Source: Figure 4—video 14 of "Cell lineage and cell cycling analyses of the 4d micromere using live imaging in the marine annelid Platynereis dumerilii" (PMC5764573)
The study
The authors film live embryos and larvae of a marine worm and trace, cell by cell, the descendants of one early cell, the 4d micromere, whose two daughters are ML (left) and MR (right).

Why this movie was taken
It follows one sub-lineage, 8ML, a daughter from the eighth division of ML. One otherwise untreated embryo (Sample A), posterior view, single panel. At the four-cell stage its D quadrant was injected with mRNA for HistoneH2A-mCherry (nuclei), mVenus-Cdt1(aa1-147) (nuclear cell cycle reporter) and EGFP-caax (membranes); fluorescence is shown in grey. Coloured spots are nuclei tracked by hand in Imaris, not fluorescence: blue, ML lineage; yellow, 8ML sub-lineage; orange, MR lineage, only partly traced; magenta/pink, putative primordial germ cells. Confocal stacks covering 60–70 µm were taken every 10 min for about 12 h from 8 h after fertilization, at an estimated 26–28°C. The clock shows elapsed time. The paper says the file also includes a 360° rotation, which is not development. Scale bar 20 µm.

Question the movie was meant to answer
When do the yellow-marked cells appear, how do they divide, and where do they lie relative to the other marked cells?

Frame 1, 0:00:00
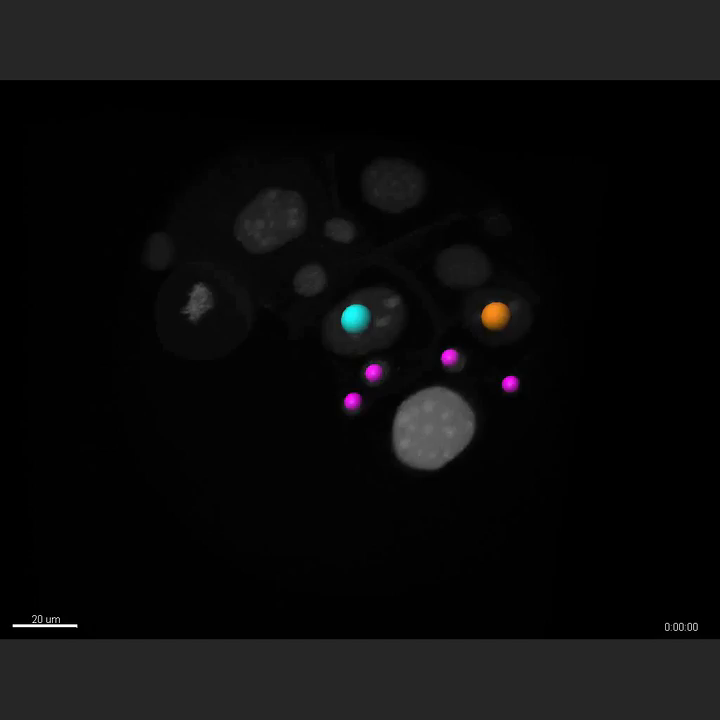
The mesodermal stem-cell system of this spiralian embryo is at an early stage: ML and MR have each apparently already budded off two tiny cells, while 8ML does not yet exist. The 4d micromere normally splits into left and right founders, ML and MR. These first give rise to the putative primordial germ cells, then divide repeatedly and unequally in a stem-cell-like way, and much of their progeny builds the paired mesodermal bands. Because only the D quadrant received mRNA, the labelled nuclei belong to D descendants, including 4d and its neighbours; the rest of the embryo is present but dark.

The frame shows one tracked ML nucleus and one tracked MR nucleus on either side of the midline, with two small putative germ cells near each. That arrangement fits two very unequal divisions per side before filming began. ML's large nuclear area holds two brighter patches, possibly chromatin condensing before division, but one frame cannot settle this. A very large, bright, speckled nucleus beside the germ cells probably belongs to the yolky 4D macromere. An unmarked D-quadrant cell has condensed chromosomes, so it is in mitosis.

No yellow marker is present. The experiment now asks when ML's eighth division produces 8ML, and how its descendants divide and settle.

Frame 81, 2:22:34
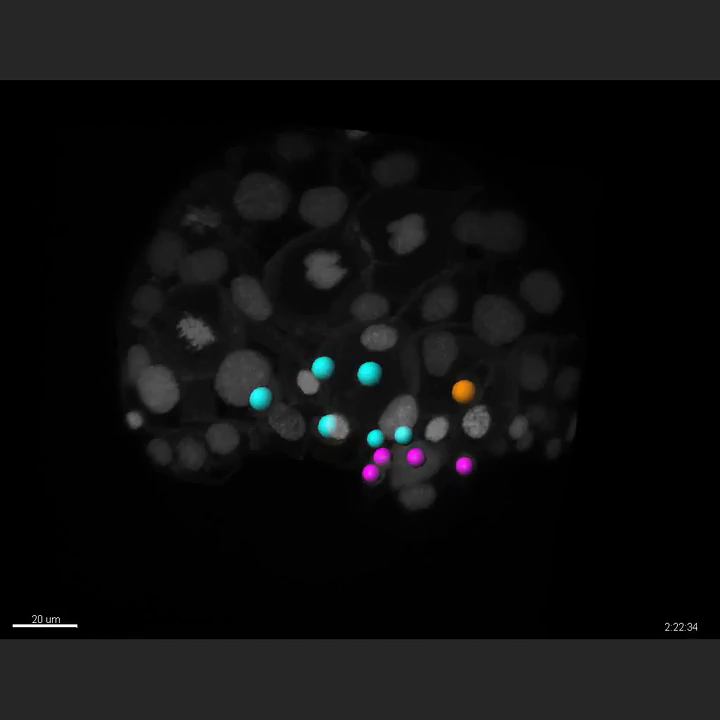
ML is dividing repeatedly, building its side of the mesoderm in a stem-cell-like manner: tracked ML nuclei rise from one to six. The first two additions settle among the putative germ cells within about 50 minutes; later ones appear farther lateral, with no doubling of all cells at once. If all five are direct ML daughters and the two germ cells came first, ML has divided seven times, so 8ML should come next. No yellow marker is present yet.

All four putative germ cells remain undivided, suggesting they cycle slowly or have paused. MR's single marker says little, because its lineage is only partly traced.

The presumed 4D macromere enters mitosis near two hours: its bright nucleus gives way to condensed chromosomes, then two smaller, dimmer nuclei lie there, probably its daughters. Meanwhile, unmarked D-quadrant cells, probably largely ectodermal 2d descendants, multiply around the mesoderm; several still show mitotic chromosomes.

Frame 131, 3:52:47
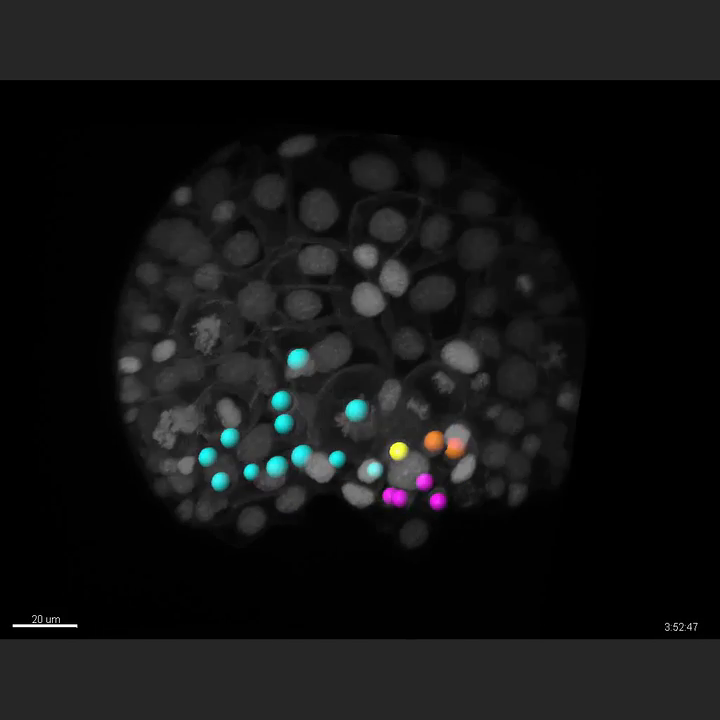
ML now makes its eighth division, supporting the earlier count of seven, and its two products behave very differently. ML's chromosomes condense around 3:06, and by 3:13 the yellow-marked 8ML lies on the midline side, between its sister and the MR lineage and beside the germ-cell group. The larger, more lateral sister is no longer ML: the authors' tracking of the same embryo names it 8ml. The size relation is therefore reversed from ML's first buds, where the small daughter was the one set aside and ML stayed large. By 3:53 8ML is still undivided, while 8ml, a large rounded cell, has condensed chromosomes again after about 40 minutes.

Most of the growth comes from ML's earlier daughters: blue-marked nuclei rise from six to twelve as three lateral cells become nine through staggered divisions, probably expanding the left mesodermal band. The two early daughters near the germ cells do not divide. Division therefore differs by birth order and position, perhaps through inherited factors or local signals.

The four putative germ cells also remain undivided but gather closer together near the midline, possibly carried by movements of surrounding tissue. MR's changing marker number reflects partial tracking.

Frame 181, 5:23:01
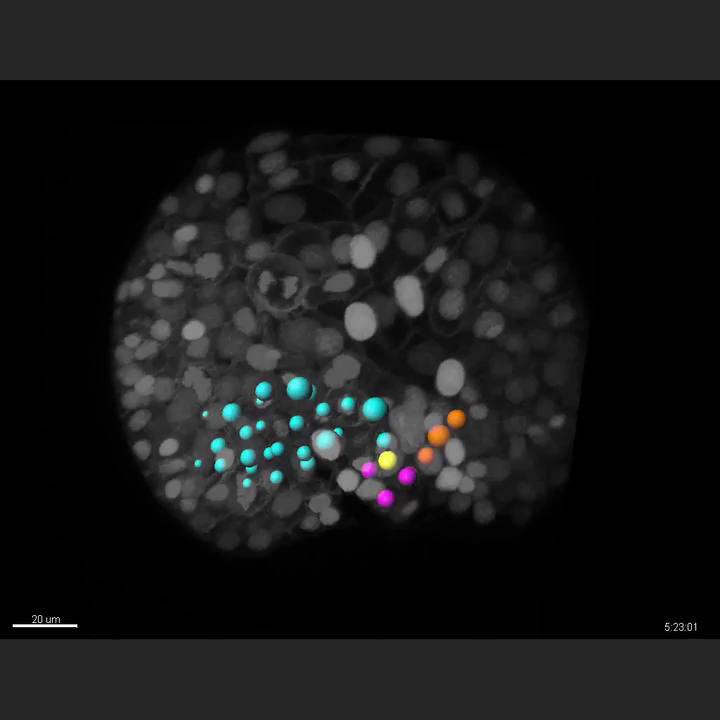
8ML now behaves unlike the mesoderm beside it: it stays a single cell for more than two hours after its birth, long enough for its large sister 8ml to divide repeatedly. Its cycle has probably lengthened or paused. It lies close beneath 8ml, among the putative germ cells. Those show no division; only three are visible now, but four were still seen at 5:08, so the fourth is probably hidden.

8ml has taken over the fast divisions. The mitosis seen at 3:53 yields a daughter on its lateral side by 4:00, its chromosomes condense again around 4:32-4:40, and by 4:47 a second large daughter lies on its lateral, germ-cell side. That fits a cycle of roughly 45 minutes, close to ML's own last interval. By 5:23 the 8ml branch has about five cells while 8ML has one, and the authors' tracking shows that one of those five is the cell now sitting between 8ml and 8ML. The two sisters of a single division therefore cycle at very different rates.

Blue-marked nuclei rise from 12 to about 26, mostly by staggered divisions of earlier progeny, filling a loose arc into a compact left field, the probable mesodermal band. Dividing unmarked cells, probably ectodermal, crowd around it.

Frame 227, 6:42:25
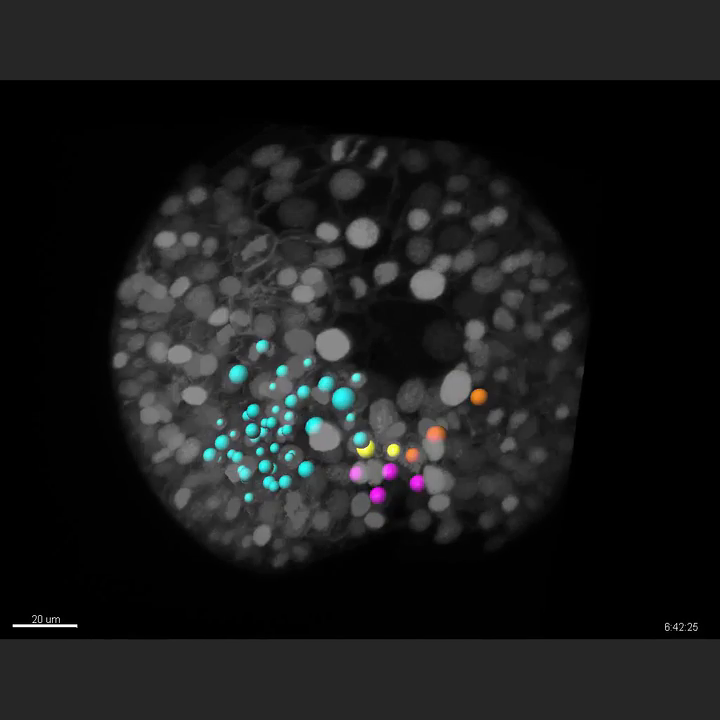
8ML was cycling slowly rather than stopped: it remains single through 6:38 and has two yellow-marked daughters at 6:42. Born by 3:13, it took about three and a half hours to divide, more than four times the roughly 45-minute cycle of its sister 8ml. Longer interphase, perhaps a drawn-out G1 or G2, is the likely cause, but Cdt1 signal cannot be separated from histone here. The daughters lie side by side along the left-right axis, one next to an 8ml descendant and the other beside the innermost MR-lineage cell, so 8ML progeny now bridge the gap between the two lineages just above the germ cells.

Four putative germ cells are visible again, still undivided, so the one missing at 5:23 was hidden.

Blue-marked nuclei rise from about 26 to about 40 by staggered divisions, yet their field becomes denser rather than wider. The left mesoderm is therefore probably packing or rearranging as it proliferates, although stacking in depth could exaggerate this.

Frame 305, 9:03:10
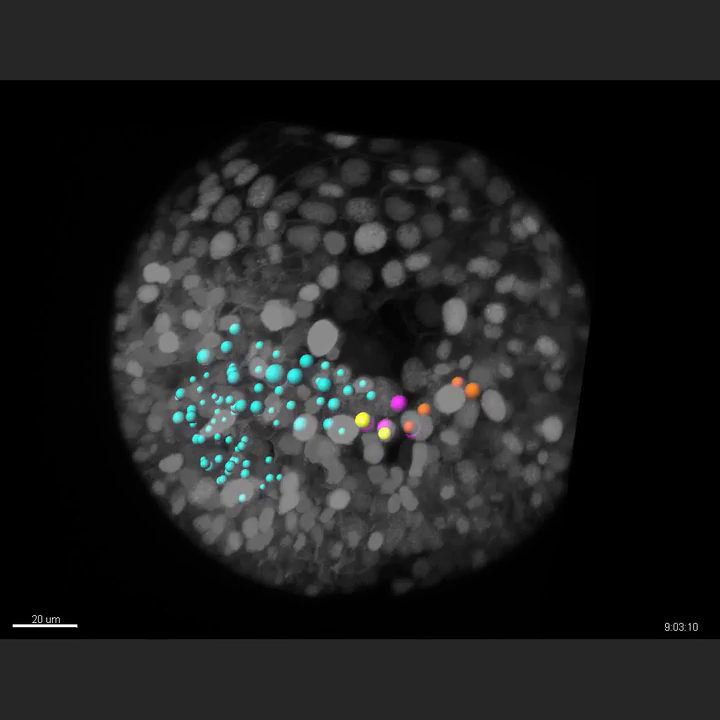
The 8ML sub-lineage slows again: its two cells stay undivided from 6:42 to 9:03, so the slow cycle seen before their birth seems to have been inherited, or imposed by their position. The neighbouring germ cells also remain four. The two groups now interleave: the 8ML daughters tilt from side by side to oblique, and by 8:18 one germ cell lies on their yolk side rather than all four lying beneath them. Local rearrangement or movement of surrounding tissue could do this.

Other ML progeny nearly double, from about 40 to 75 marked nuclei. Their compact field spreads into a curved band, with small nuclei in a lateral arm and several new cells reaching toward 8ML. The authors' tracking assigns the medial part of this band, next to 8ML, to its sister 8ml. The single largest 8ml nucleus is replaced by two or three of similar size, as expected if 8ml's early unequal divisions give way to more equal ones. 8ml's fast, spreading clone and 8ML's two slow cells thus lie side by side.

Unmarked labelled cells fill the notch below the germ cells by about 8:18, probably ectoderm closing over the surface, although embryo turning could contribute.

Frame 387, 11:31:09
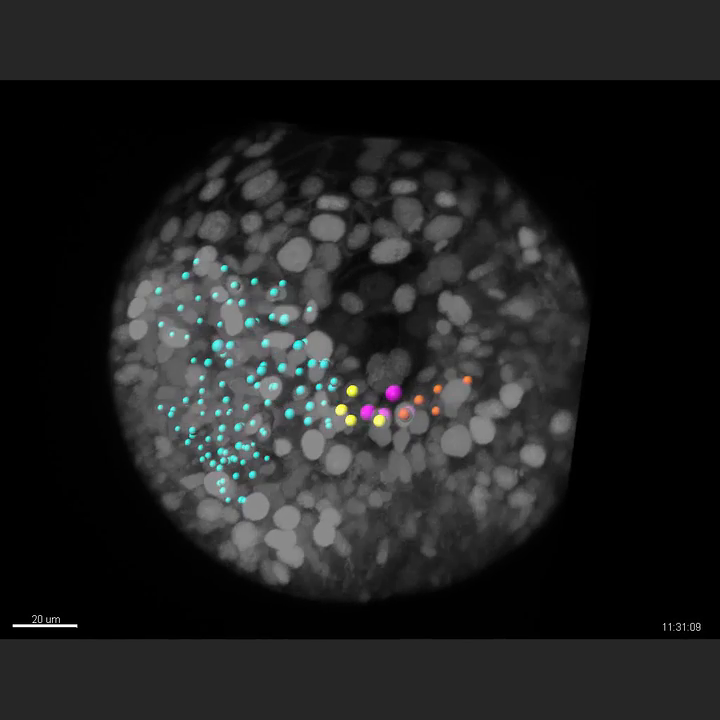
The 8ML sub-lineage resumes slow, staggered division, reaching three cells by 9:21 and four between 11:27 and 11:31. The daughter nearer the left mesoderm divides first, about two hours and forty minutes after its birth: two smaller markers replace it while the midline cell's marker is unchanged. The second division comes about two hours later and most likely involves one of its progeny, because the new pair straddles that cell's former position and the midline cell stays single. These sister branches therefore cycle asynchronously, and the slow cycling persists into a second generation without being a permanent arrest.

The 8ML cells divide beside the germ cells, which show no sign of division: one marker is now largely hidden, but the group never exceeds four. Three 8ML cells now link the left mesoderm to the germ cells, while the fourth remains among them near the MR lineage.

Other ML progeny rise from about 75 to roughly 100 marked nuclei and spread along the left flank in a broad sheet. The large 8ml-derived nuclei seen earlier no longer stand out, fitting later, more equal divisions into smaller cells.

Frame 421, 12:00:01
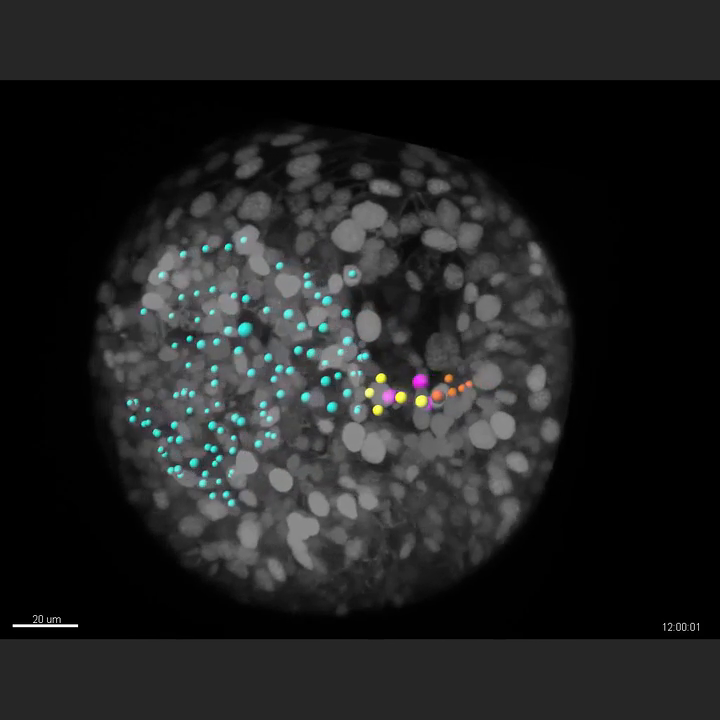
The 8ML sub-lineage reaches five cells when its slowest branch divides: by 11:42 the single midline cell has become two yellow-marked cells, obliquely placed among the germ cells. This branch took about five hours from its birth by 6:42, roughly twice as long as its sister. Inherited differences or local signals could set that delay.

Neither the three 8ML cells beside the left mesoderm nor the four putative germ cells divide further by 12:00. 8ML has therefore made five cells in nearly nine hours, while other ML progeny exceed one hundred. In this worm the mesodermal posterior growth zone comes to lie just posterior to the germ-cell cluster (PMC3348064), so these cells are possible founders of it, but the movie does not test that fate.

The clock then stays at 12:00:01 while the view rotates, so the widening ML sheet, converging MR markers and renewed hiding of one germ cell reflect viewing angle, not migration.

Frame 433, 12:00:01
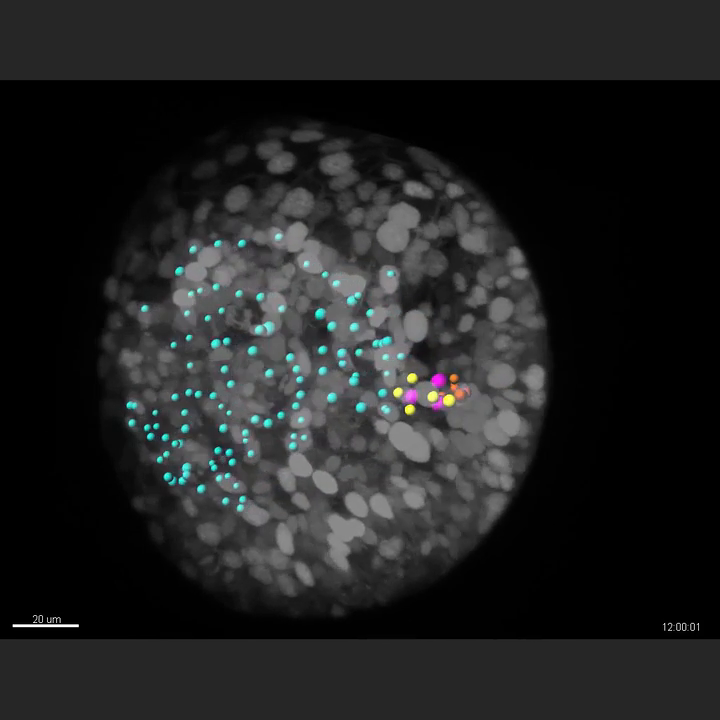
Development does not advance here: the clock stays at 12:00:01 while the view turns toward the left flank, so no cell divides or migrates. The turn does show how the lineages are layered, because cells nearer the posterior surface sweep further across the view than deeper ones.

By that measure, the five 8ML cells lie beneath superficial D-quadrant nuclei, probably ectoderm, and mostly just outside the putative germ cells. The cell of the midline pair nearest MR even crosses in front of a germ cell. 8ML progeny therefore border the germ cells in depth as well as along the left-right axis, close enough for contact or local signalling, though neither is tested.

Laterally placed ML nuclei shift little, so the left mesoderm probably curves inward and forward around the flank. The MR markers bunch up, suggesting their row also runs deeper. Three germ cells are clear; the fourth is probably hidden among the MR markers.

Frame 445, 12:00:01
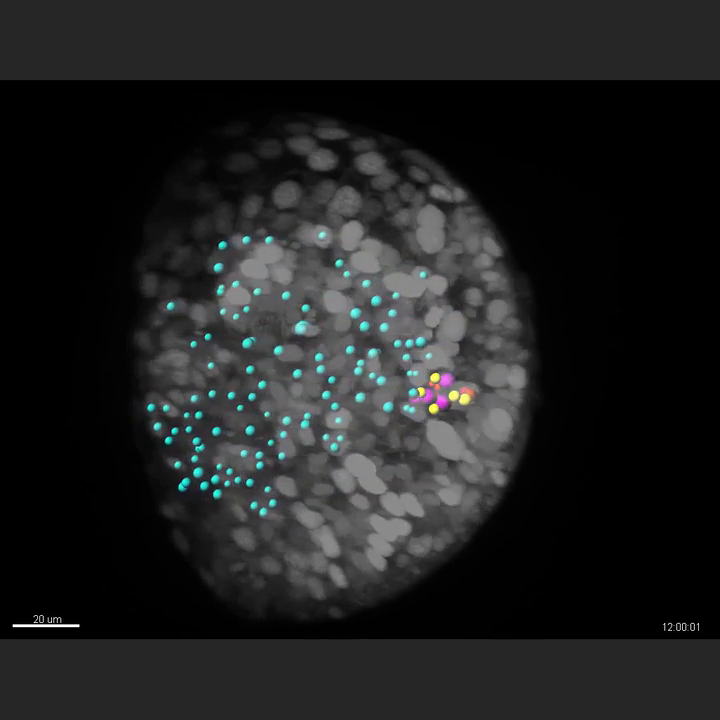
Development stays paused at 12:00:01, so 8ML remains at five cells, and the tighter clustering of its progeny with the germ cells and MR cells is not aggregation. The view has only turned further onto the left flank, which now exposes the depth order of the lineages.

Superficial unmarked nuclei, probably ectoderm, sweep furthest across the view. Most ML nuclei on the flank follow closely, the 8ML cells move less, and the three clear germ cells least. Some MR markers even shift the opposite way, as expected for cells beyond the centre of the turn. This supports an order from left flank to midline and beyond of ML mesoderm, 8ML cells, germ cells, then MR, with 8ML progeny forming a partial cover over the germ cells.

The left mesoderm now reads as a broad curved sheet just beneath the surface layer, although the limited stack depth makes the far flank fade. The fourth germ cell remains largely hidden.

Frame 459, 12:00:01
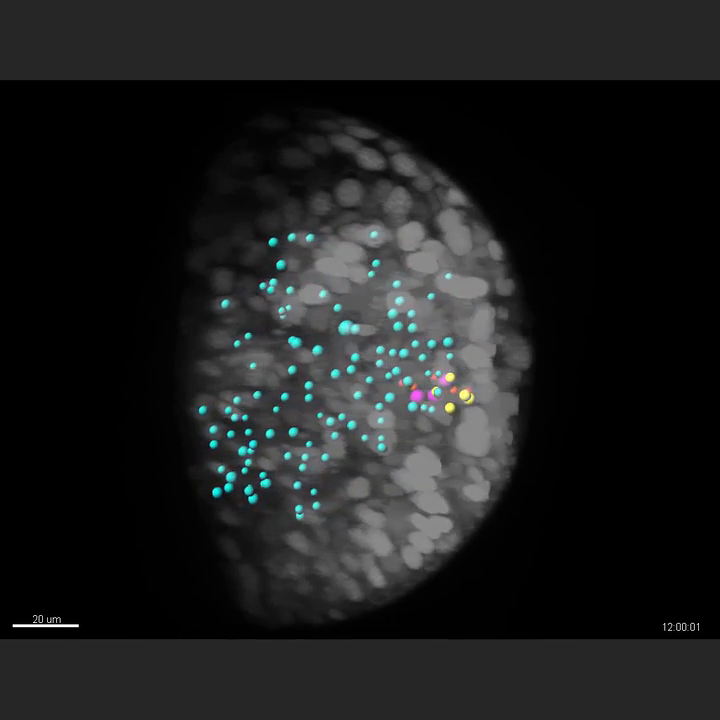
Development remains paused at 12:00:01, so 8ML still has five cells and nothing has divided or migrated. The further turn toward a left-side view does show how the 8ML progeny are layered around the putative germ cells. The posterior surface is now close to profile, with most 8ML cells between it and the germ cells, which sit further inward. This refines the earlier idea of a partial cover: the cover lies mainly on the germ cells' posterior side, itself under superficial D-quadrant nuclei that are probably ectoderm.

The two cells of the late-dividing midline branch now nearly eclipse each other, so they are separated mainly along the left-right axis. A small ML nucleus crosses in front of another 8ML cell, placing that ML mesoderm just lateral to it. MR markers spread out behind the germ cells, toward the right side. The left mesoderm extends inward and forward from this cluster, fading where the stack ends.

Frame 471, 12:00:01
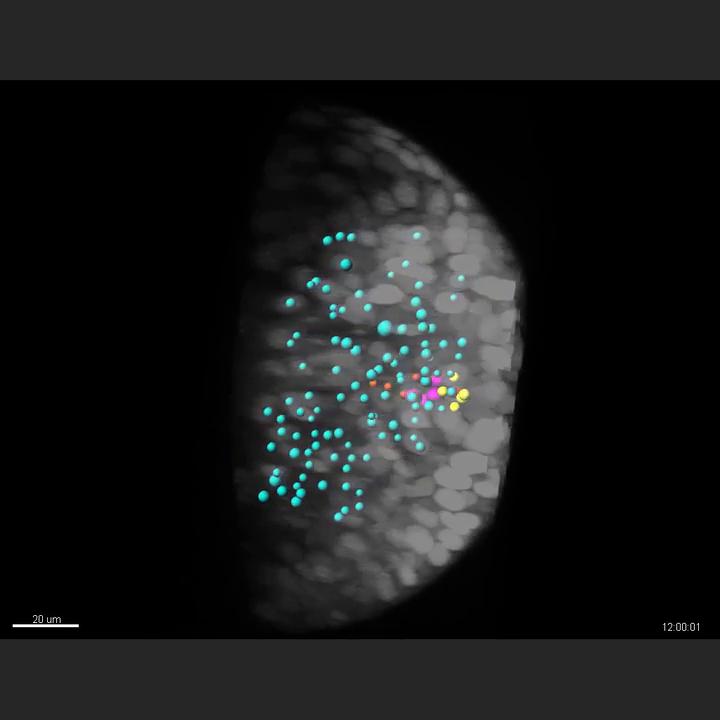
The embryo stays paused at 12:00:01, so this further turn to a near side-on view adds anatomy, not behaviour: 8ML still has five cells. The lineages are now nearly in profile. Most 8ML cells sit at the posterior end of the germ-cell cluster, and the germ cells lie just inward. A fourth germ cell may be re-emerging, partly covered.

The MR markers shift opposite to the left-flank ML nuclei, placing them on the far, right side. They now form a row running forward from the germ cells, probably the partly traced counterpart of the left mesoderm. The ML field broadens from a narrow end beside 8ML into a wide sheet with two denser regions further forward, as expected if the mesoderm spreads away from a posterior source.

The blunt posterior face is probably partly the stack's limit, so my earlier reading of it as the embryo's surface in profile was too strong. The roughly 15 µm of unmarked tissue, probably largely ectoderm, covering 8ML is therefore a minimum.

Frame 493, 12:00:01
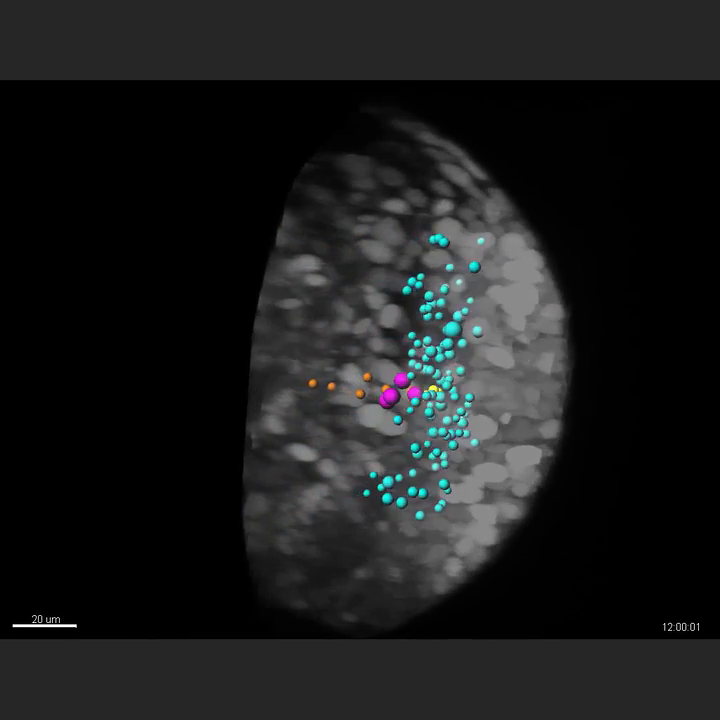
The embryo is still paused at 12:00:01, so 8ML remains at five cells, and the apparent collapse of the ML field into a narrow strip is not convergence. The view has turned past the left side toward the inner, yolk-facing part of the stack, catching the left mesoderm almost edge-on. The ML progeny therefore form a thin curved sheet, mostly about 20-30 µm across in this projection, with an inward-bending end and unmarked nuclei, probably ectoderm, outside it.

All four putative germ cells are now exposed, confirming that the fourth was only hidden. They lie on the inner side of the 8ML cells, most of which disappear behind ML mesoderm. Large unmarked nuclei beside the germ cells could be daughters of the presumed 4D macromere.

The MR row lengthens away from the germ cells, so it runs obliquely forward and rightward, not simply forward as I suggested. That fits a right-hand counterpart to the ML sheet.

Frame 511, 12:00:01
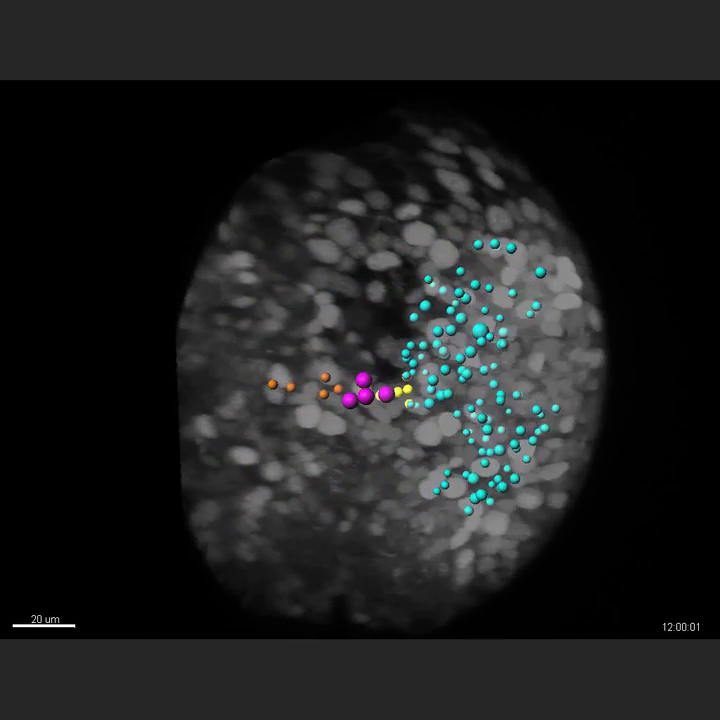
The embryo remains paused at 12:00:01, so the re-opening of the ML field into a broad sheet is not spreading. The view has turned further toward the inner, yolk-facing side, and it shows the system's left-right order most plainly: ML mesoderm, then 8ML progeny, the putative germ cells, and the MR row on the far side. Four 8ML cells now form a short bridge between ML mesoderm and all four germ cells. One is partly covered by a germ cell, supporting a position just posterior to them; the fifth is probably hidden.

The ML sheet is now roughly 45 µm across, with two lobes that narrow toward 8ML. Its inner edge borders a region with few labelled nuclei, possibly yolk-rich macromere or unlabelled A-C quadrant tissue.

Two pairs of large unmarked nuclei now lie near the germ cells, so my suggestion that such nuclei are 4D daughters is less secure, unless those daughters divided again.

